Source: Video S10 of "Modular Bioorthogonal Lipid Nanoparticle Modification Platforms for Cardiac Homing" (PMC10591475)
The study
The authors coat preformed lipid nanoparticles (LNPs) with a two-part membrane-binding protein. One part is a supercharged GFP anchor fused to SpyCatcher; the other carries SpyTag and mCherry, with or without CshA, a fibronectin-binding bacterial protein meant to target the heart. Coated LNPs are tested on cultured myoblasts and in live zebrafish larvae.

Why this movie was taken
It belongs to a live-imaging series of the heart, dorsal aorta and caudal vein plexus after injection of differently coated LNPs or proteins. By file order, this one is the caudal vein plexus of a larva 2 days after fertilization, given 1:3-LNPs, the control coat without CshA (2 nL, about 3 million particles, injected into the duct of Cuvier). GFP (anchor part) is green; mCherry (SpyTag part) is red. Single panel, confocal laser scanning microscope. Printed clock runs from 0 to 30.30 s; scale bar 10 µm.

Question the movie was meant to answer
How do the green and red signals of the control-coated LNPs appear and behave over time in these venous vessels?

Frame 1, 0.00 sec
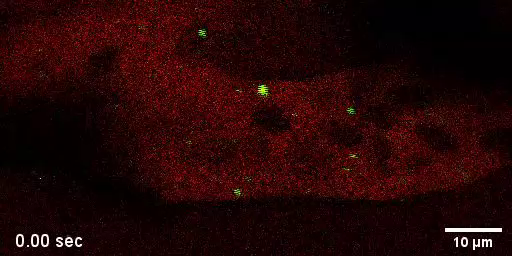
The caudal vein plexus is a web of thin-walled venous channels in the tail that collects blood returning toward the heart. In other zebrafish work, its endothelial cells, with help from macrophages, act as scavengers, stripping many circulating nanoparticles from plasma through receptors such as stabilins. The experiment asks how LNPs in the control coat, without fibronectin-binding CshA, behave here: whether they circulate, stick to the wall or lose their coat.

At this moment plasma carries abundant mCherry, which fills a lumen roughly 20 µm wide and outlines its walls, leaving the surrounding tissue nearly unlabelled. Blood cells, probably mostly erythrocytes, exclude the protein and appear as oval shadows several micrometres long. The GFP anchor is instead concentrated in a few puncta. The brightest, beside the upper wall, also contains mCherry signal, consistent with both coat parts staying together, while others are mainly GFP.

This mismatch suggests that much of the mCherry is soluble, either excess or detached from the anchor, although dispersed LNPs too small to resolve could contribute. The largest puncta, 1–2 µm across, are probably clusters or LNPs gathered by cells, though brightness and motion during scanning can enlarge them. Whether the wall-adjacent ones are attached cannot be judged from one frame.

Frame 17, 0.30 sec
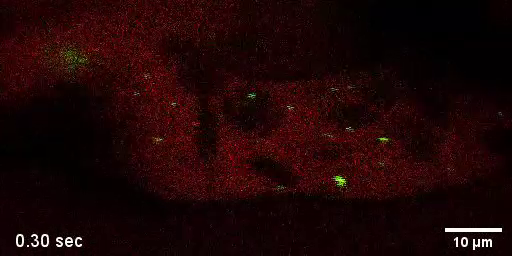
The flow is carrying the control-coated LNPs through the plexus, and none of the GFP-anchor puncta seen at the start has stayed in place. The brightest one, which lay beside the upper wall, was gone from that spot within about 0.06 s, which settles the earlier uncertainty: it was not firmly attached. Other puncta appear in the lumen and vanish just as quickly, so flow is replacing them faster than individual particles can be traced here, and I would not assign a direction or speed.

Blood cells also change position and outline between moments. One now casts a narrow shadow across the channel, probably an erythrocyte seen edge-on, though motion during scanning could distort it. A diffuse GFP patch in the adjoining channel may be a cluster outside the focal plane.

mCherry still fills the plasma. Its modest dimming also affects the surroundings, and 0.3 s is too short to suggest clearance; a shift in focus or detection is likelier.

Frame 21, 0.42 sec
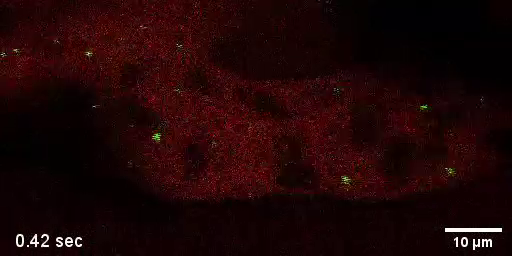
Flow brought a cell-sized GFP-anchor body through the channel. At about 0.36 s it lay in the lumen, roughly 5 by 8 µm with soft edges, and 0.06 s later it was gone, so nothing held it there. It is far larger than a single LNP and close to the size of a blood cell. mCherry looks weak within it, and a plasma-excluding shadow borders one side. My guess is a circulating blood cell carrying LNPs or freed anchor, since supercharged GFP can bind cell membranes; a blurred LNP aggregate is also possible. The same alternatives now apply to the earlier diffuse patch, but I cannot tell whether it was the same object.

The smaller puncta also remain mobile. One near the lower wall lies almost where a bright one sat at 0.30 s, but that spot was empty in between, so this is probably a new arrival rather than adhesion. mCherry still fills the plasma, with blood-cell shadows rearranged throughout.

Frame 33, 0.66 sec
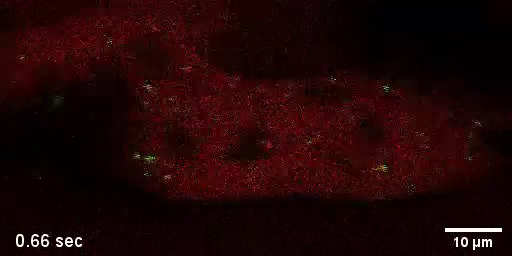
Flow is now bringing through particles with different coat signals, including some dominated by mCherry rather than by the GFP anchor. One lay beside a blood-cell shadow at 0.48 s, with a similar one about 2 µm away 0.06 s later, possibly the same particle moving slowly. By 0.60 s that position was empty, and now a small mCherry-rich spot borders another plasma-excluding cell. I cannot link all these sightings into one track, but their closeness to blood cells makes a cell-associated cluster possible; chance overlap is also plausible. mCherry-rich spots could be aggregated SpyTag protein, or LNPs whose GFP is dim or quenched. Because the two signals may be recorded moments apart in moving blood, colour alone cannot prove coat separation.

GFP puncta became sparse at 0.54–0.60 s, then several reappeared, some grouped near the wall at the channel bend. This suggests uneven delivery, or passage through focus, rather than capture. mCherry still fills the plasma.

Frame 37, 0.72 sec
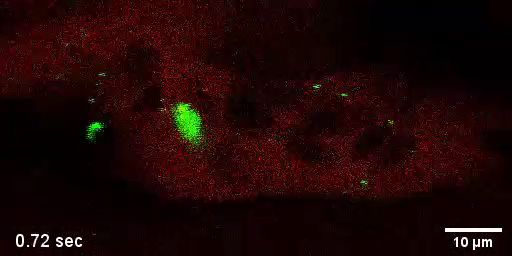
Flow has delivered another cell-sized body rich in GFP anchor, absent from this part of the lumen 0.06 s earlier. It is oval, about 5 by 8 µm, and much brighter and sharper than the one at 0.36 s. Its size and smooth outline fit a blood cell better than a blurred LNP aggregate, strengthening the earlier guess.

The signal fills the body rather than outlining it. That could mean the cell has internalized anchor or is leaky and stained throughout, although an optical section grazing a coated surface would look similar. mCherry is weak inside, apart from a slight overlap at one end, so the cell probably carries anchor without a matching amount of SpyTag protein. A cell with its own GFP cannot be excluded.

A smaller GFP crescent, about 3 µm, has appeared beside the bend, just outside the well-labelled plasma. It may be part of a second labelled cell at the vessel edge; whether it is held there needs later frames. Most blood-cell shadows remain unlabelled, so labelling is selective.

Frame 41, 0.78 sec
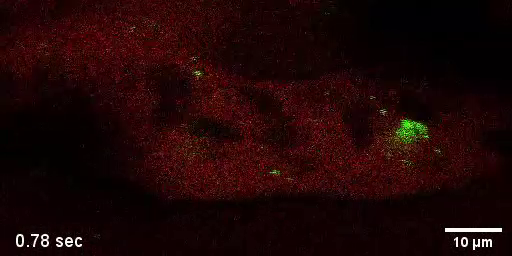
The flow has cleared both GFP-rich bodies from where they lay 0.06 s ago, so neither was held. The crescent beside the bend therefore no longer looks retained: it was probably part of a passing cell, perhaps in a poorly labelled or out-of-focus side of the lumen.

Another GFP-rich body, about 5 µm across, now lies near the far, narrowing end of the channel. If it is the oval cell, it travelled roughly 39 µm, or about 0.65 mm/s, which is plausible for venous flow at this age. It is dimmer and more ragged, however, so it could equally be the crescent's cell or a new arrival. The same cell could look this way after tumbling or leaving focus.

The smaller puncta and blood-cell shadows have been replaced as well, including a new elongated shadow in mid-lumen. With mCherry still filling the plasma, the interval shows transit, with no visible capture by the wall.

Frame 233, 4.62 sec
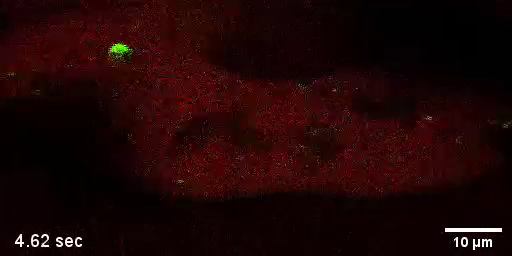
Circulation continues to deliver control-coated LNPs in an uneven stream, and I see no lasting GFP-anchor deposit on the endothelium after nearly 4 s. The passage of labelled cells seems to repeat: a GFP-rich crescent lies beside the bend again at 0.84 s, almost where the first one was, and a GFP-rich body about 4 µm across lies near the narrowing end at 0.90 s. If these are one cell, it covers about 55 µm in 0.06 s, or 0.9 mm/s. Two such similar passages suggest several labelled cells following one fast stream, though the links remain tentative.

Puncta appear close to the lower wall several times, but at different positions, which favours passing particles over adhesion.

Clustered signals add support for cell-associated anchor. At 2.70 s several GFP foci surround a faint patch within about 8 µm, as if studding one blood cell, though particles travelling together could look the same. At 3.36 s a bright pair about 2 µm apart carries both GFP and mCherry, consistent with coat parts still together. A compact GFP-rich body, about 4 µm across, now lies in the adjoining channel, brighter on one side; it could be part of a labelled cell or a large aggregate.

mCherry in plasma fluctuates without a steady decline, so a soluble or finely dispersed pool persists.

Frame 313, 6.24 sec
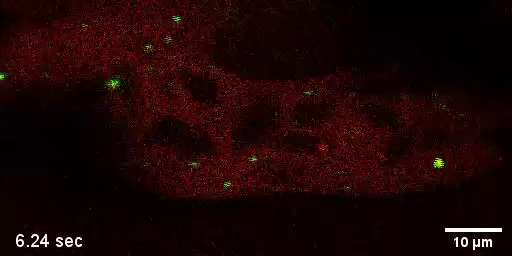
Flow delivers coat-bearing clusters in quick succession and clears each at once. At 5.16 s two touching GFP-rich bodies lie beside the bend, each about 3 µm, one with mCherry overlap at its core, plus a third near the lower wall; none is in the same place 0.06 s later. Their small size and pairing fit coated-LNP aggregates at least as well as whole labelled cells. A cluster with strong GFP and mCherry follows near the bend at 5.28 s, and a similar one lies about 16 µm farther into the main lumen at 5.34 s. If they are the same, this intact-looking cluster travels at nearly 0.3 mm/s toward the narrowing end.

A different kind of carrier appears at 5.82 s: a grainy GFP-rich body about 4 µm across sits where mCherry is locally reduced, as it is in the shadows of blood cells. That favours anchor bound to or inside a cell over a cluster suspended in plasma. The other blood cells remain unlabelled shadows, whose number varies from moment to moment with no sustained crowding.

The compact particle now near the narrowing end carries both coat signals, but that spot was empty at 6.00 s, so it is a new arrival. mCherry-dominant spots recur at 6.00 and 6.24 s, so they remain a minor circulating population. A GFP punctum in the unlabelled region beside the channel at 5.46 s soon vanished, suggesting passage through a poorly labelled neighbouring vessel rather than lasting tissue uptake.

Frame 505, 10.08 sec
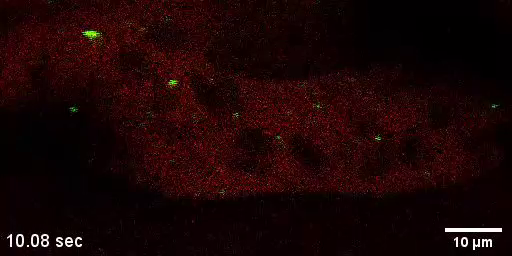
Flow keeps exchanging the LNP clusters without any lasting capture by the endothelium, now over 10 s. One can be followed along the vessel wall: a GFP-rich cluster about 4 µm across lies against the upper wall beside the bend at 7.74 s, then about 11 µm and a further 6 µm along it at 7.80 and 7.86 s. It moves at roughly 0.1–0.2 mm/s, slower than the fastest links, as expected from drag close to endothelium, and it does not stop. Its combined GFP and mCherry signal is consistent with coat parts still together.

At 7.50 s two GFP-rich clusters, the larger about 2–3 µm, travelled close to the lower wall, and a similar one came near there at 9.42 s, but the site was empty in between. This repeated near-wall traffic may reflect erythrocytes pushing larger particles outward, or slower flow at the wall making them easier to catch in focus.

An mCherry-rich spot at 7.50 s borders a faintly GFP-tinted, cell-sized shadow. At 8.64 s a speckled, cell-sized GFP patch lies at the bend, and small puncta overlap or edge other shadows at 8.16 and 8.82 s and again now. This modestly supports carriage by blood cells, though crowding makes chance overlap likely.

Plasma mCherry persists, so bulk clearance is not evident on this timescale.

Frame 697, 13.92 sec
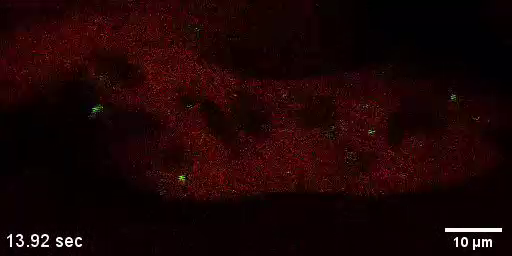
The plexus is receiving a run of large coat-bearing bodies, and flow still clears each one. The largest are cell-sized: a dim GFP-rich body about 6 µm across lies at the edge of the adjoining channel at 10.80 s, and a brighter one about 7 µm across lies near the narrowing end at 10.86 s, gone 0.06 s later. If they are one cell, it covered about 53 µm, or 0.9 mm/s, much like the passage at 0.84–0.90 s; two labelled cells are also possible. mCherry adds little inside either, as in the earlier GFP-rich bodies.

Smaller rounded clusters, about 3 µm across, lie in the adjoining channel at 10.74 and 12.00 s, roughly 7 µm apart, with that stretch empty at 11.34 s, so they are successive passages rather than one held deposit. A cluster matching the first lay 16 µm upstream 0.06 s earlier, suggesting about 0.3 mm/s. Both carry mCherry overlap, suggesting that some anchor still has its SpyTag partner. Both sit in labelled plasma without an obvious cell shadow and are smaller than an erythrocyte, which favours LNP–protein aggregates.

Another cluster caps a blood-cell shadow at 12.00 s, and a small punctum borders one now. The GFP spot at the inner bend lies about 4 µm from one seen at 10.08 s, but nothing persisted there between, so I see no wall capture. Plasma mCherry stays within its earlier fluctuations.

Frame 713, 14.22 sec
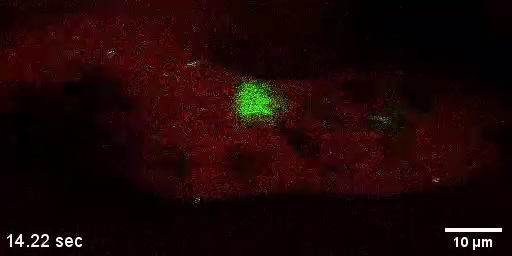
Flow carries a GFP-rich, cell-sized body out of the adjoining channel and round the bend into the main lumen. Absent at 14.10 s, it lies in the adjoining channel at 14.16 s and about 23 µm farther along now. If this is one object, as its matching size and brightness suggest, it moves at roughly 0.4 mm/s toward the narrowing end, more convincing evidence for that direction than the tentative link at 0.78 s.

The body is about 7 µm across and evenly bright, with little mCherry inside. This favours a blood cell rather than a loose LNP cluster: probably one that has taken up anchor or lets it in through a damaged membrane, though intrinsic GFP or autofluorescence remains possible. Its passage beside the upper wall shows no arrest.

Farther along, a plasma-excluding shadow has a faint GFP tint, perhaps a weakly labelled cell. Other shadows remain dark, so labelling is still selective. Puncta keep being replaced, and plasma mCherry again fluctuates.

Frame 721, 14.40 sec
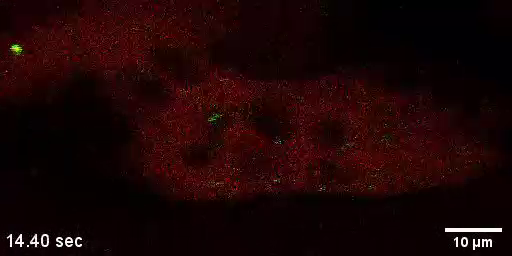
Flow has swept the GFP-rich cell out of view, so its position beside the upper wall was only a passing one. At roughly 0.4 mm/s it should still have been in the main lumen at 14.28 s, but only unlabelled cell shadows and puncta were there. It either sped up toward the narrowing end or left the focal plane, so the earlier speed estimate is less secure.

A compact GFP-rich cluster gives separate support for that direction. It lies by the lower wall near the bend at 14.28 s, and a similar one, drawn out along the channel, lies about 28 µm farther along 0.06 s later. If they are the same, it travels at nearly 0.5 mm/s close to the endothelium without arresting, and it has left view now.

A cluster carrying both coat signals has just entered the adjoining channel, consistent with intact coat pairs still circulating. Small GFP foci edge one blood-cell shadow at 14.34 s and another now, again compatible with carriage by cells or chance overlap.

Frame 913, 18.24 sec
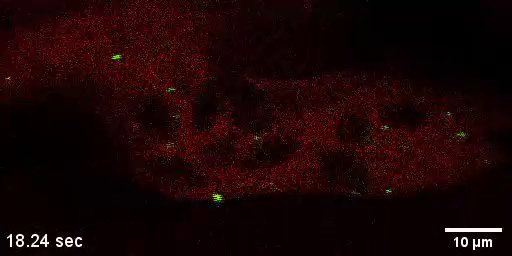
The endothelium now holds a particle for the first time. A GFP-positive punctum about 1 µm across comes to rest on the lower wall at 14.64–14.70 s and stays at one spot, while blood cells and other LNP clusters stream past, until about 16.56 s. It dims during the first second, then is lost. A hold of nearly 2 s means adhesion or tethering, but brief and weak: it could have detached, or bleached or slipped out of focus while still bound. An isolated event could come from scavenging by venous endothelium or from nonspecific binding; CshA is not needed to explain it. The punctum is too small to tell whether it also carries mCherry.

Most near-wall particles do not stop. A weak punctum at this wall at 17.58 s has moved on 0.06 s later. The bright one there now was followed from 18.12 s, advancing only about 3 µm per 0.06 s, near 0.05 mm/s, as slow flow beside a wall would carry it.

Faster traffic continues away from this wall. A GFP-rich body about 5 µm across, with mCherry reduced inside it, passes mid-lumen at 17.22 s, which fits a labelled blood cell. A bright cluster at the bend at 18.06 s is matched by one 34 µm farther along at 18.12 s, or nearly 0.6 mm/s. Dual-signal clusters pass at 15.66 and 16.32 s, and an mCherry-dominant spot touches the upper wall at 17.58 s and moves on.

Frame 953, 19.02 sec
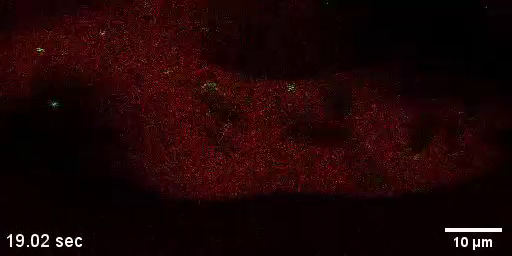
Flow carries the slow near-wall LNP cluster away along the endothelium. From its place at 18.24 s it advances about 6 µm by 18.30 s and a further 12 µm by 18.36 s, so it speeds up from roughly 0.05 to 0.1 and then 0.2 mm/s, still beside the lower wall. That argues against rolling or tethering; a particle drifting into a faster layer, or a pulse in flow, would explain the acceleration. Others pass close to this wall at 18.48 and 18.78 s, yet the wall carries no bright punctum now, so the brief hold seen from 14.64 s has not been repeated here.

A compact mCherry-dominant spot beside blood-cell shadows at 18.36 s is gone by 18.48 s, so this minor population also keeps moving. A weak GFP patch now caps a cell shadow near the bend, again compatible with carriage by cells. A GFP punctum has appeared in the poorly labelled region beside the adjoining channel; one sighting cannot distinguish uptake outside the lumen from passage through another vessel.

Blood cells, crowded at 18.24–18.36 s, have thinned, leaving the lower lumen mostly plasma, still filled with mCherry.

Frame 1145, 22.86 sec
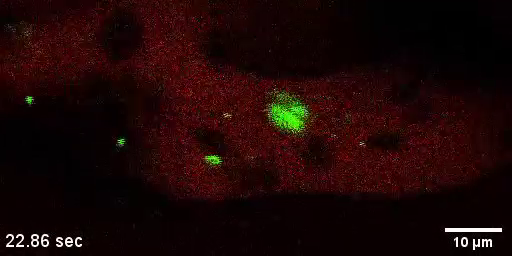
The larva twitches in this interval: at 20.76 s the whole vessel is displaced by about 7 µm along its length, returning within about 0.1 s to almost its old place, with the bend shifted by some 2 µm. A brief tail-muscle contraction is the likely cause. Blood cells and LNP clusters keep moving through the channel immediately afterwards, and the twitch leaves no visible deposit.

A compact cluster 3–4 µm across touches the upper wall near the bend at 20.94 s with strong GFP and mCherry together, the clearest sign yet that some coat pairs remain together. A matching cluster lies about 17 µm farther along the same wall 0.06 s later, near 0.3 mm/s, so the endothelium did not hold it. A GFP-rich body about 5 µm across, poor in mCherry, passes near the narrowing end at 20.94 s.

Flow now brings another rare GFP-rich blood cell into mid-lumen, about 7 µm across, while the unlabelled cells around it still appear as shadows in the mCherry-filled plasma. Its GFP is brightest along one side with a grainier margin, so anchor may be unevenly distributed in or on the cell, though partial focus could look the same. It could be a different cell or one of the earlier ones recirculating.

The punctum beside the adjoining channel at 19.02 s had left by 19.68 s, favouring passage through a poorly labelled vessel over uptake. Two new puncta in that region may be doing the same.

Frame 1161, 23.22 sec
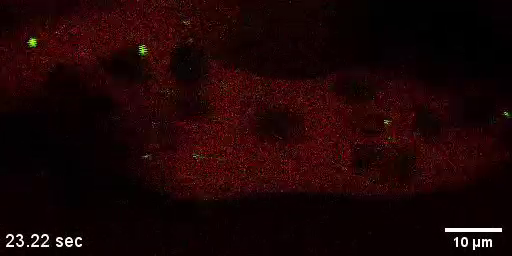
Blood cells move through this junction at very different speeds, and here one unlabelled cell can be followed throughout. Its plasma-excluding shadow moves from the adjoining channel to the upper wall at the bend, covering about 13 µm in 0.36 s, or roughly 0.035 mm/s, most of it in the second half. That is about ten times slower than my earlier particle links, so those speeds do not represent all traffic here. The cell probably starts in slow flow where channels meet and then joins a faster stream; brief wall contact or a pulse in flow could also contribute.

The GFP-rich cell, by contrast, has left view within 0.06 s, by fast flow or loss of focus. LNP clusters then arrive as a burst: few at 22.92 s, many at 22.98–23.04 s, few by 23.16 s. One beside the bend carries both coat signals, but none is retained. The two puncta outside the labelled plasma also vanish by 22.92 s, again favouring transit over uptake.

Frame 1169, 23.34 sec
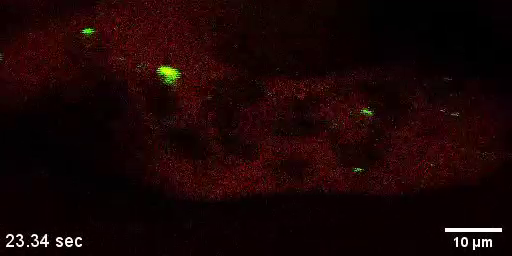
Flow in the adjoining channel is slow enough here to follow one LNP cluster across three successive moments. A GFP-rich punctum advances about 7 µm, then about 3 µm, toward the bend, averaging roughly 0.08 mm/s. The unlabelled cell that had reached the upper wall seems to keep pace, moving some 6–7 µm into the main lumen by 23.28 s and probably another 5 µm since. Cell and particle therefore appear to share a stream of about 0.1 mm/s, strengthening the view that the cell had joined faster flow. The punctum's deceleration could reflect a heartbeat-driven pulse or crowding by blood cells, but two steps cannot tell.

A larger cluster, about 4 µm across and absent 0.06 s earlier, now lies at the bend. It carries strong GFP with mCherry overlap, so some coat pairs probably remain together. It borders a blood-cell shadow, though attachment is unproven. A punctum that touched the upper wall at 23.28 s has already gone, again showing no capture.

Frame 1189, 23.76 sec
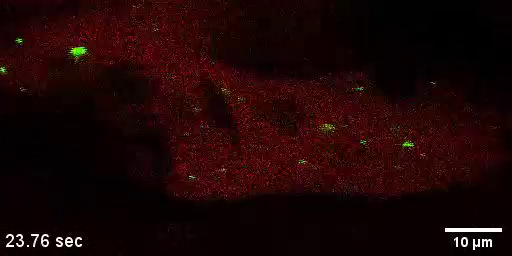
Fast and slow streams run side by side at this junction, so an LNP's speed depends on which stream it joins. The large cluster at the bend probably moves about 24 µm into the main lumen by 23.40 s, near 0.4 mm/s. Its size and combined GFP–mCherry signal match, and it leaves the blood-cell shadow it bordered, arguing against attachment. Meanwhile the punctum followed in the adjoining channel advances only 2–3 µm, and then probably 9 µm by 23.52 s, still below 0.1 mm/s. Two inlets merging, or faster flow at a different depth, could explain the contrast.

A similar dual-signal cluster lies near the lower wall at 23.52 s, upstream of the first one's last position, so it is probably another arrival. It is gone 0.06 s later, when bright clusters are nearly absent, again showing uneven supply. New ones follow, including a GFP-rich cluster now in the adjoining channel. No wall deposit persists, while unlabelled blood cells keep passing through mCherry-filled plasma.

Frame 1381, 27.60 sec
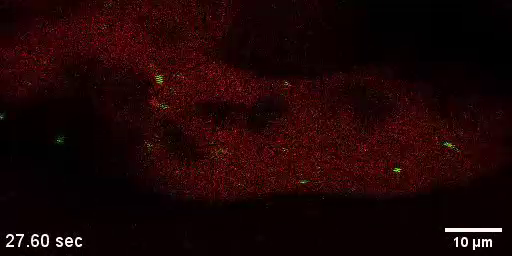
Flow carries a strikingly large GFP-anchor structure through the plexus. At 25.38 s it forms two nested loops at the bend, about 15–17 µm across, with plasma inside and little added mCherry. At 25.44 s a folded, GFP-rich mass lies near the narrowing end, about 37 µm farther on, implying roughly 0.6 mm/s, and by 25.50 s it has gone. It is wider than any blood cell here and deforms as it travels, so it is probably a flexible strand or membrane sheet: an anchor-rich aggregate, or shed cell membrane bound by supercharged GFP. Tumbling during the scan may exaggerate its shape.

Smaller carriers pass too. A dual-signal cluster about 5 µm across lies in the adjoining channel at 24.18 s, another follows at 24.42 s, and GFP-rich bodies 4–5 µm across appear at 25.98 and 26.34 s, the latter gone 0.06 s later.

Outside the labelled plasma, a GFP punctum is now unmistakably slow. One enters below the adjoining channel at about 25.02 s, creeping near 4 µm/s before fading. One a few micrometres ahead, probably the same particle back in focus, can be followed almost continuously from 26.64 s to now, averaging about 1.5 µm/s toward the main lumen. That is hundreds of times slower than luminal traffic. It could be anchor or LNPs inside a perivascular or endothelial cell, or a particle in a nearly stagnant, poorly labelled vessel. In the main lumen mCherry still fills the plasma.

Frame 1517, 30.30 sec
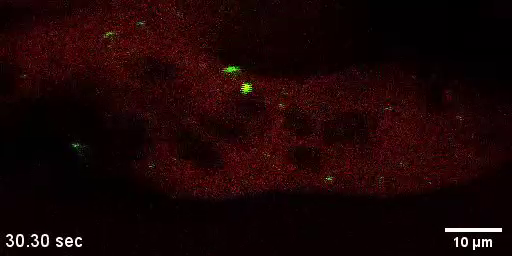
The GFP-positive punctum below the adjoining channel is one slowly moving object: it stays visible throughout, creeping about 3 µm toward the main lumen from 27.60 to 30.30 s. It slows from nearly 2 µm/s before 28.5 s to about 0.7 µm/s afterwards, while its core brightens and shows a fainter, grainy skirt a few micrometres wide. LNPs or anchor carried inside a perivascular or endothelial cell would fit. So would a particle settling in a dying side branch: in other work at this age, one arm of a caudal-vein loop narrows and loses flow while its neighbour speeds up [PMC8318303]. Without a cell marker, uptake remains unproven.

Elsewhere particles only pass. GFP-rich clusters appear at the same spot on the lower edge of the adjoining channel at 29.40 and 29.88 s, but the spot is empty at 29.46 and again at 29.82 and 29.94 s, so these are separate arrivals on a shared path rather than a pause on the endothelium.

In the main lumen, flow still exchanges clusters. Two now lie beside the bend, one touching the upper wall and the other with strong dual signal, consistent with paired coat parts. Over 30 s the main channel's wall has gained no lasting deposit; the hold of nearly 2 s that began at 14.64 s remains the only arrest I found there. Plasma mCherry persists.

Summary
The caudal vein plexus drains tail blood toward the heart, and in other zebrafish work its scavenger endothelium and macrophages clear circulating nanoparticles [PMC9665412]. Here, blood flow dominated what happened to the control-coated LNPs. From 0 to 30.30 s, mCherry filled the plasma, with unlabelled blood cells, probably mostly erythrocytes, passing as shadows. The GFP anchor was concentrated in puncta and clusters that flow usually replaced within 0.06 s. Supply was uneven, with a burst at 22.98–23.04 s. Tentative links suggest about 0.3–0.6 mm/s in fast streams, perhaps 0.9 mm/s at most, always toward the narrowing end; near the walls clusters drifted at 0.05–0.2 mm/s (7.74–7.86 and 18.12–18.36 s), and one blood cell moved at 0.035 mm/s (22.86–23.22 s). Rare GFP-rich, cell-sized bodies passed at 0.72, 10.86, 14.22 and 22.86 s, and a looped GFP structure about 16 µm across at 25.38 s. One punctum was held on the main channel's lower wall from 14.64 to about 16.56 s; no deposit lasted. Outside the labelled plasma, a GFP punctum crept slowly from about 25 s to the end. The larva twitched at 20.76 s without visible effect on this pattern.

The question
The movie answers this partly. The two coat signals behave differently: mCherry is mostly diffuse in plasma and fluctuates without clear clearance, whereas GFP anchor is mostly punctate and mobile. A companion movie with mCherry but no evident GFP signal shows the same filled plasma around dark blood cells, so mCherry can look like this without visible anchor. Some clusters carry both signals (7.80, 20.94, 23.34, 30.30 s), consistent with intact coat pairs; others are mainly GFP, and a minority mainly mCherry (0.48, 6.24 s). Apart from the single hold of nearly 2 s, near-wall clusters moved on, so stable capture is not evident in this plane. The movie cannot show whether diffuse mCherry is free protein or unresolved LNPs, whether lipid accompanies either signal, what happens over minutes to hours, or whether CshA changes it.

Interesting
First, some blood-cell-sized bodies are GFP-rich but mCherry-poor (0.72, 10.86, 14.22, 22.86 s), and in two smaller ones mCherry is below the surrounding plasma (5.82, 17.22 s), as expected of cells. Selected or damaged cells may have bound or taken up anchor without its partner. The looped structure at 25.38 s is too large for a blood cell and may be an anchor-rich strand or shed membrane. I am moderately confident that most of the others are cells. Blood-cell reporter lines, a viability dye and uninjected larvae would test this.

Second, a GFP punctum beside the adjoining channel creeps at about 1–2 µm/s, slowing from 26.64 to 30.30 s. It could be transport inside an endothelial or perivascular cell, or a particle in a stagnant vessel. I am confident it is one object, but not of its location. Endothelial and macrophage reporters with z-stacks, plus stabilin mutants, would help.

Third, speeds differ several-fold between neighbouring streams and near walls, and the only wall arrest was brief. In other work, paired branches of the caudal vein diverge in flow at this age [PMC8318303]. Slow pockets could lengthen LNP contact with endothelium. My confidence is moderate for slow near-wall transport and low for its effect on capture, because one arrest is not a rate. Faster volumetric imaging, synchronized to the heartbeat, could map flow and contact times.

